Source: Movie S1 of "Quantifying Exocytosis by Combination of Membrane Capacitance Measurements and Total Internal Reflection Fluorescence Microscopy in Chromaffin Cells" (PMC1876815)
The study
The authors patch-clamp single cultured bovine adrenal chromaffin cells while imaging them by TIRF microscopy, to compare vesicle secretion at the footprint (the membrane facing the coverslip) with secretion from the whole cell.

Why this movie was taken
It is the example recording of both methods on one cell. Top: TIRF image of the footprint; large dense core vesicles are labelled with overexpressed NPY-mRFP, shown in grey. Only vesicles near the membrane are lit (penetration depth 263 nm). The authors score secretion when a spot drops to background in under 200 ms. Bottom: membrane capacitance trace, which reports total cell surface area. The cell is held at −70 mV and given seven 100 ms depolarizations to −5 mV at 5 Hz. The movie shows about 4 s before and 8.5 s after a stimulation period of about 2 s, marked in red; white arrows are author annotations on individual spots. Acquired and displayed at 5 Hz. Scale bar 5 µm.

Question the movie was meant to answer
What do individual vesicles at the footprint do before, during and after stimulation, and how does this relate in time to the capacitance trace?

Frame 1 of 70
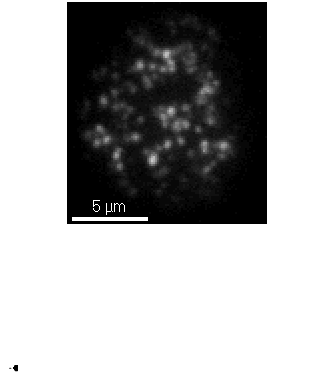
A bovine chromaffin cell is at rest, held at −70 mV, where its voltage-gated calcium channels stay almost entirely closed and its large dense core vesicles have no calcium signal to fuse. These vesicles store catecholamines with peptides; here they also carry NPY-mRFP, so each small spot across the roughly 10 µm footprint is a labelled vesicle, or a tight cluster, within a few hundred nanometres of the plasma membrane. Brighter spots probably lie closer to the membrane, carry more cargo or overlap; the faint ones, commoner toward the cell's edge, probably sit deeper or where the membrane lifts off the glass. One image cannot tell which are docked, and none can be called primed, meaning that SNARE complexes are partly assembled and waiting for calcium to act on synaptotagmin.

The depolarizations will open calcium channels and should trigger fusion. A fusing vesicle adds its membrane to the cell surface, raising capacitance wherever on the cell it happens, and may release its NPY-mRFP, making its spot vanish. mRFP is fairly insensitive to pH, so abrupt loss should mean cargo escape, while slower dimming could be retreat from the membrane or bleaching. The capacitance trace has only just begun, so this frame serves as the pre-stimulus vesicle map.

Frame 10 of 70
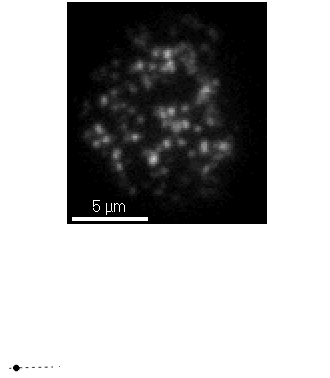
The cell remains unstimulated, and over about 1.8 s I see no clear fusion: no isolated vesicle drops to background between frames. The capacitance record says little here. After its opening point it advances as a thin, straight dashed line, which probably only leads toward the next measurement, so it neither proves a constant surface area nor shows a slow gain of membrane.

Most vesicles hold their positions, including the bright one in the lower footprint and the group at the left edge. This fits tethering or docking to the membrane, or caging by the cortical actin mesh, which in other chromaffin-cell studies restricts vesicles near the surface (PMC5748413). Some still shift locally: in the upper cluster a faint neighbour gradually resolves into a distinct spot beside the brightest vesicle, and the crowded groups at the centre and right margin change outline. These gradual changes probably reflect short movements along or toward the membrane, not secretion. Staying put does not show that a vesicle is primed; the depolarizations will test that.

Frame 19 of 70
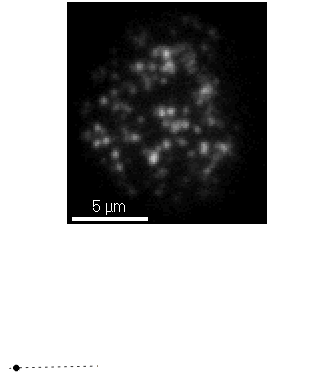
The cell is still at rest about 3.6 s in, just before the expected depolarizations, and its vesicle population remains largely unchanged: no isolated vesicle is lost abruptly. The straight dashed capacitance line has no new measured point along it, so slow membrane addition elsewhere on the cell can be neither shown nor excluded; the quiet footprint is the evidence for rest.

Most bright vesicles hold their places, but a few change gradually. The uppermost vesicle of the left-edge group loses up to about half its contrast over several frames, and a small one beside the central group dims, while a faint spot emerges just below the upper cluster. Near the lower right margin, separate signals blend into a more continuous streak, probably as neighbouring vesicles shift closer together. Such slow, two-way changes suggest small movements within the evanescent field rather than cargo release; bleaching alone would not make some spots brighter. They set the baseline: only faster losses should count as secretion once calcium enters.

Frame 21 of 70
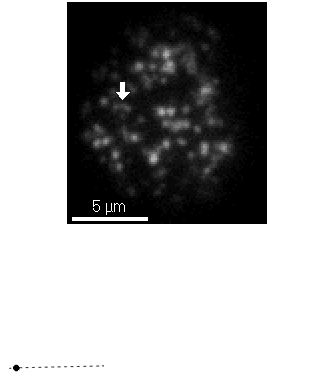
The cell still shows no secretory response about 4 s in: no vesicle disappears and the stimulation mark has not yet appeared. Calcium channels should therefore still be mostly closed.

The authors now single out a faint vesicle group in the left part of the footprint. Nothing has fused there yet: the group keeps its brightness through both new frames, so the mark probably flags a vesicle about to be lost. The capacitance line, still a straight dashed run without a fresh measurement, cannot say whether any membrane was added elsewhere. Even a true flat trace would not exclude a single event, since one chromaffin vesicle is known to add only about 1 fF to a cell of several pF, probably too little to see at this scale.

Elsewhere the bright vesicles hold their places, consistent with tethering or docking, so the resting map is essentially intact as stimulation approaches.

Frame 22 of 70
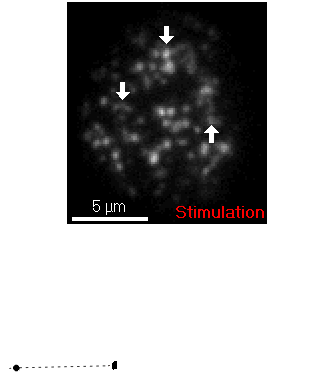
The cell enters the marked stimulation period but has not yet visibly responded. The capacitance record now thickens into real measurements at the level of the line before, so no membrane has measurably been added, and the first depolarization may not have arrived: capacitance cannot be read while the voltage is stepped, so a pulse should leave a gap, and none has appeared. Once the membrane reaches −5 mV, voltage-gated calcium channels should open, calcium will rise steeply near their mouths, and primed vesicles close by could fuse within tens of milliseconds as synaptotagmin binds it.

The footprint agrees. Of the vesicles now marked, the one near the right margin keeps its signal, the one in the upper cluster remains bright, and the left group is still faintly visible. The arrows therefore again point to vesicles before anything happens to them, and the remaining map is unchanged.

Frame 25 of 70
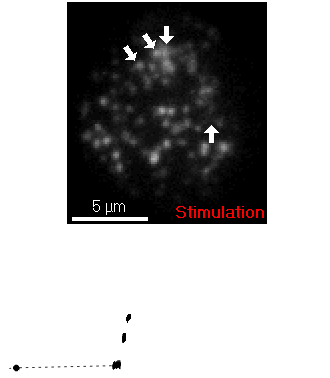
The cell has begun secreting: calcium entering during the depolarizations is now probably driving primed vesicles to fuse. After the first pulse gap capacitance jumps clearly above baseline, and after the second it climbs again by about three quarters as much, so each early pulse adds net membrane somewhere on the cell. A smaller second step could mean the most release-ready vesicles are being used up or that calcium channels are inactivating, but two steps are few.

At the footprint, the middle of the marked left group vanishes within one frame, one frame before the first gap and jump appear, so it may have fused spontaneously unless image and trace are offset by a frame. Later, as the second step appears, the marked vesicle near the right margin drops to background within one frame, and the upper-cluster one loses its sharp spot amid a diffuse haze, as expected if NPY-mRFP is escaping and spreading beneath the cell. A bright unmarked vesicle left of centre also goes, but over about three frames, stretching into a faint streak without a haze; that slower loss fits retreat or movement better than release, though a slow discharge is possible. Two newly marked neighbours in the upper cluster remain visible, and most other vesicles stay put, probably unprimed or far from channels.

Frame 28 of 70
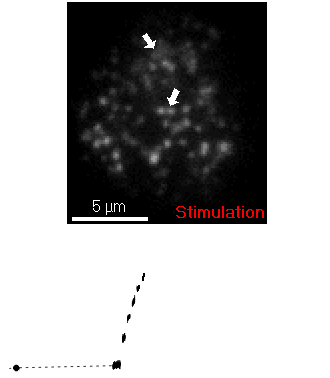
The cell keeps secreting with each pulse, but with diminishing returns: three more capacitance steps appear, and across all five so far they shrink steadily to about 40% of the first. The primed pool near calcium channels is probably emptying faster than it refills. Channel inactivation is a real alternative, since in mouse chromaffin cells a pair of 100 ms pulses left calcium current inactivated for about half a second (PMC4960491), longer than the interval here; endocytosis offsetting the added membrane could also contribute.

At the footprint, both marked neighbours in the upper cluster lose their sharp spots as the third step appears. Each leaves a broader haze that fades over the next few frames, which fits NPY-mRFP escaping and spreading slowly in the narrow cleft against the glass; retreat into the cell would more likely dim a spot without spreading it. Several releases in this cluster could reflect local channels, or simply many vesicles there. The newly marked right member of the central pair has dimmed slightly but persists, so I cannot call it fused. The fourth and fifth steps come with no further clear footprint loss, so they probably report fusion elsewhere on the cell or of unlabelled vesicles.

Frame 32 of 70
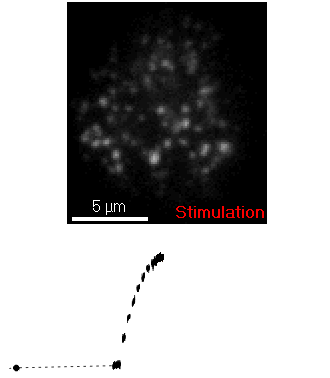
The cell's secretion is slowing towards a plateau as the depolarization train ends. A sixth capacitance step is smaller again, about a third of the first. After a seventh gap, matching the seventh pulse, the record becomes a continuous band that starts only slightly higher and creeps upward. The pulses are therefore probably over although the stimulation mark persists, and the creep suggests residual calcium still fusing vesicles slightly ahead of any membrane retrieval. The shrinking steps fit depletion of the primed pool, calcium-channel inactivation, or both; this record cannot separate them.

The right member of the central pair now probably fuses: its spot persists, then smears toward the vesicles below and is gone a frame later, leaving a haze, while its left partner stays sharp. The spreading favours NPY-mRFP escape over retreat, and since it comes just after the last gap it may be a delayed fusion on residual calcium. By contrast, the left vesicle of the lower right pair loses about half its signal in one frame and regains nearly all of it within two, slightly reoriented. It was evidently not emptied, so a brief movement can imitate the start of a release. A vesicle below the central pair brightens and stays bright, perhaps by moving closer to the membrane. Most others hold their places, so many vesicles near the membrane were evidently not release-ready.

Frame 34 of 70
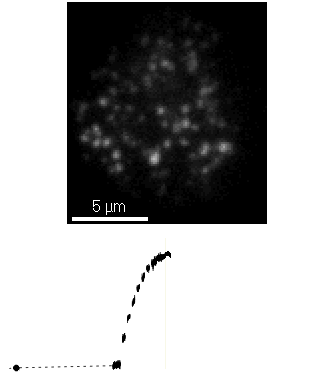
The cell has left the stimulation period, and its whole-cell secretion is levelling off. With the membrane presumably back at −70 mV, calcium channels should close within milliseconds, but residual calcium takes longer to be buffered and pumped away. This probably supports the last slight creep of capacitance, now just reaching a plateau. The trace dips at its very end, but by too little to call membrane retrieval; a plateau could mean that fusion has nearly stopped or that endocytosis balances it.

At the footprint I see no clear new fusion in these 0.4 s: the bright lower vesicle, the right-hand pair and the surviving left partner of the central pair all persist. The haze left by the central pair's fused member thins further, consistent with released NPY-mRFP diffusing away from the cleft. The many vesicles still present show that secretion slowed while labelled vesicles remained near the membrane, so the limit was more likely release-readiness or calcium than vesicle supply.

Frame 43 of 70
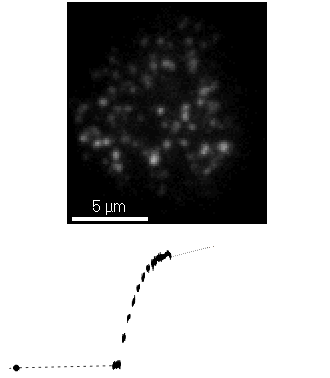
The cell is now in the quieter period after the train: with calcium channels presumably closed again, residual calcium should be falling, and labelled vesicles are no longer lost abruptly. Beyond the measured band, the capacitance record advances as a thin, straight dotted line sloping upward. It probably only joins two measurements, so neither a gentle creep nor any endocytosis can be read from it; its direction suggests that the next measured area will not be lower.

At the footprint, the last diffuse signal in the upper part clears, as expected if escaped NPY-mRFP diffuses out of the cleft. One vesicle in the right-central cluster shifts roughly half a micrometre toward its neighbour over more than a second, an active or loosely tethered movement rather than release. The uppermost vesicle of the left-edge group blurs and dims over about four frames but leaves a residue; late fusion, retreat from the membrane or sideways movement are all possible. Most others stay put, and I see no vesicles arriving in numbers to replace those lost.

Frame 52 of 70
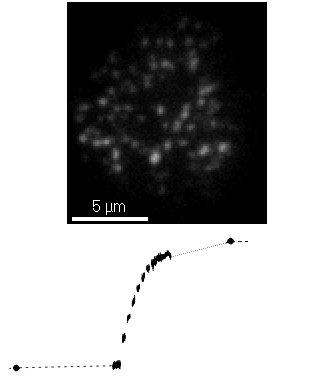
The cell has settled after the train: surface area ends up higher than at the end of stimulation, and labelled vesicles fuse rarely, if at all. A new capacitance measurement, about 9 s into the movie, lies above the previous peak by about a tenth of the evoked rise. When between the two measurements the gain came is unknown. Late fusion driven by residual calcium could explain it, as could recording drift; there is no net membrane retrieval by this time, though endocytosis may be balancing continuing fusion. The short dashed line beyond it probably leads only to another measurement.

At the footprint I see no abrupt loss. The central-right pair gradually tilts and blends as its vesicles shift. The streak near the lower right margin bends and its outline softens, but it loses less than a tenth of its signal, favouring movement over release. The brightest lower vesicle stays put, so it has survived the whole train unfused.

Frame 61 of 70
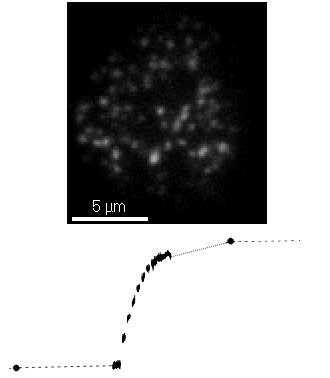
The cell stays quiet after the train for another 1.8 s, and I see no bright isolated vesicle lost abruptly. Residual calcium has probably fallen too low to drive much fusion. The dashed capacitance line probably only leads to a later measurement, so it does not yet show whether surface area is steady.

The remaining vesicles rearrange locally. The central-right pair stays merged as a short rod, its members close together but still present. A spot becomes distinct just left of the lower right pair, and a faint vesicle in the upper left brightens, both over several frames, which fits small movements along or toward the membrane. The elongated group near the upper right margin softens gradually, favouring movement, retreat or some bleaching over release. The brightest lower vesicle holds its place. These few gains fall well short of a wave of replacement, so visible refilling remains slow on this timescale.

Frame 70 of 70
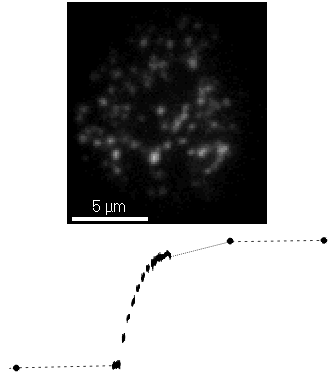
The cell ends the movie with its added membrane retained: a final capacitance measurement, roughly 4 s after the previous one, sits at nearly the same level. Net surface area therefore hardly changed between the two points, so any remaining fusion and endocytosis must roughly balance or both be slow; it does not show what happened in between.

At the footprint I see no abrupt loss. The streak near the lower right margin regains about a third of its signal over several frames and becomes a continuous arc reaching the bright vesicle above it. Its cargo was therefore probably not released when it was dimmer earlier; vesicles moving along or toward the membrane explain this better. In the left group, two overlapping vesicles separate, and a faint spot emerges at the upper right margin, perhaps a newly arriving vesicle.

The brightest lower vesicle is still unfused. Across the movie, the clear footprint losses cluster around the train, alongside the capacitance rise, while most visible vesicles remain, so nearness to the membrane alone did not make them release-ready.

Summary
A chromaffin cell holds many dense core vesicles near its membrane, but calcium quickly fuses only those that are release-ready. At rest (0–4.0 s), labelled vesicles mostly held their places with small local movements; capacitance was measured only at the start and just before the pulses, at nearly the same level. The stimulation mark began at about 4.2 s, and gaps in the trace place seven pulses between about 4.4 and 5.8 s. Each added membrane, but the steps shrank, the sixth to about a third of the first, because the primed pool ran down, calcium channels inactivated, or endocytosis offset fusion. Between about 4.4 and 6.0 s, six marked vesicles lost their sharp spots, several leaving a haze that fits NPY-mRFP escaping beneath the cell. From just before the train to 8 s the whole footprint lost nearly a third of its signal, much more than it faded at rest, mostly in the upper cluster, centre and left of centre and hardly at all at the left edge, so bleaching alone cannot explain it. Capacitance at about 9 s was a tenth of the evoked rise higher than at train end, and nearly unchanged at about 13 s, so the added membrane was retained. Many vesicles remained, including the brightest; few appeared to replace those lost.

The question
Partly answered. Before stimulation, vesicles mostly stay put or shift slightly (frames 1–21). Around the train, a minority release while most persist: left group by frame 23, right margin by frame 25, upper cluster by frames 25–28, central pair's right member by frame 31. A bright unmarked vesicle left of centre also disappears (frames 23–25), but over several frames, so release is uncertain. Afterwards vesicles rearrange without a clear abrupt loss (frames 34–70); one blurred spot near frame 43 stays ambiguous. Clear losses cluster with the capacitance climb, although the left-group loss precedes the first pulse gap by a frame and the central loss follows the last. The timing link is clear, but one-to-one matching is not: each step reports the whole cell, the fourth and fifth come without a clear footprint loss, frames are 200 ms apart, and the straight dashed and dotted stretches only join sparse measurements.

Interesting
Several vesicles left a haze lasting a few frames (frames 25–32), while the left-group and right-margin vesicles left none I could see. NPY-mRFP may be trapped in the narrow cleft against the glass, or leave slowly through a restricted pore. Escape is fairly certain for the hazy ones, the cause is not. Faster TIRF with cargoes of different sizes and a pH-sensitive lumenal tag could separate these.

Half of the marked losses occurred in the upper cluster (frames 25–28), whereas the left-edge group kept almost all its signal through the train. The cluster could be a release hotspot near calcium channels, or simply where vesicles are dense. Confidence is low with one cell. Local calcium imaging, repeated trains and comparison with randomly chosen vesicles would test it.

One vesicle in the lower right pair lost half its signal in a single frame and recovered within two (frame 30). A brief move away from the membrane or a tilt of a vesicle pair would explain it, so one-frame dimming alone is weak evidence of release. Faster imaging at two penetration depths would test this.

After stimulation, neighbouring vesicles formed a rod and an arc (frames 52–70). They may be aligning along cytoskeletal tracks, or joining in tubular or compound structures; chance overlap is possible. The rearrangement is clear, its cause a guess. Labelled actin and microtubules, drugs disrupting each, and correlative electron microscopy would help.

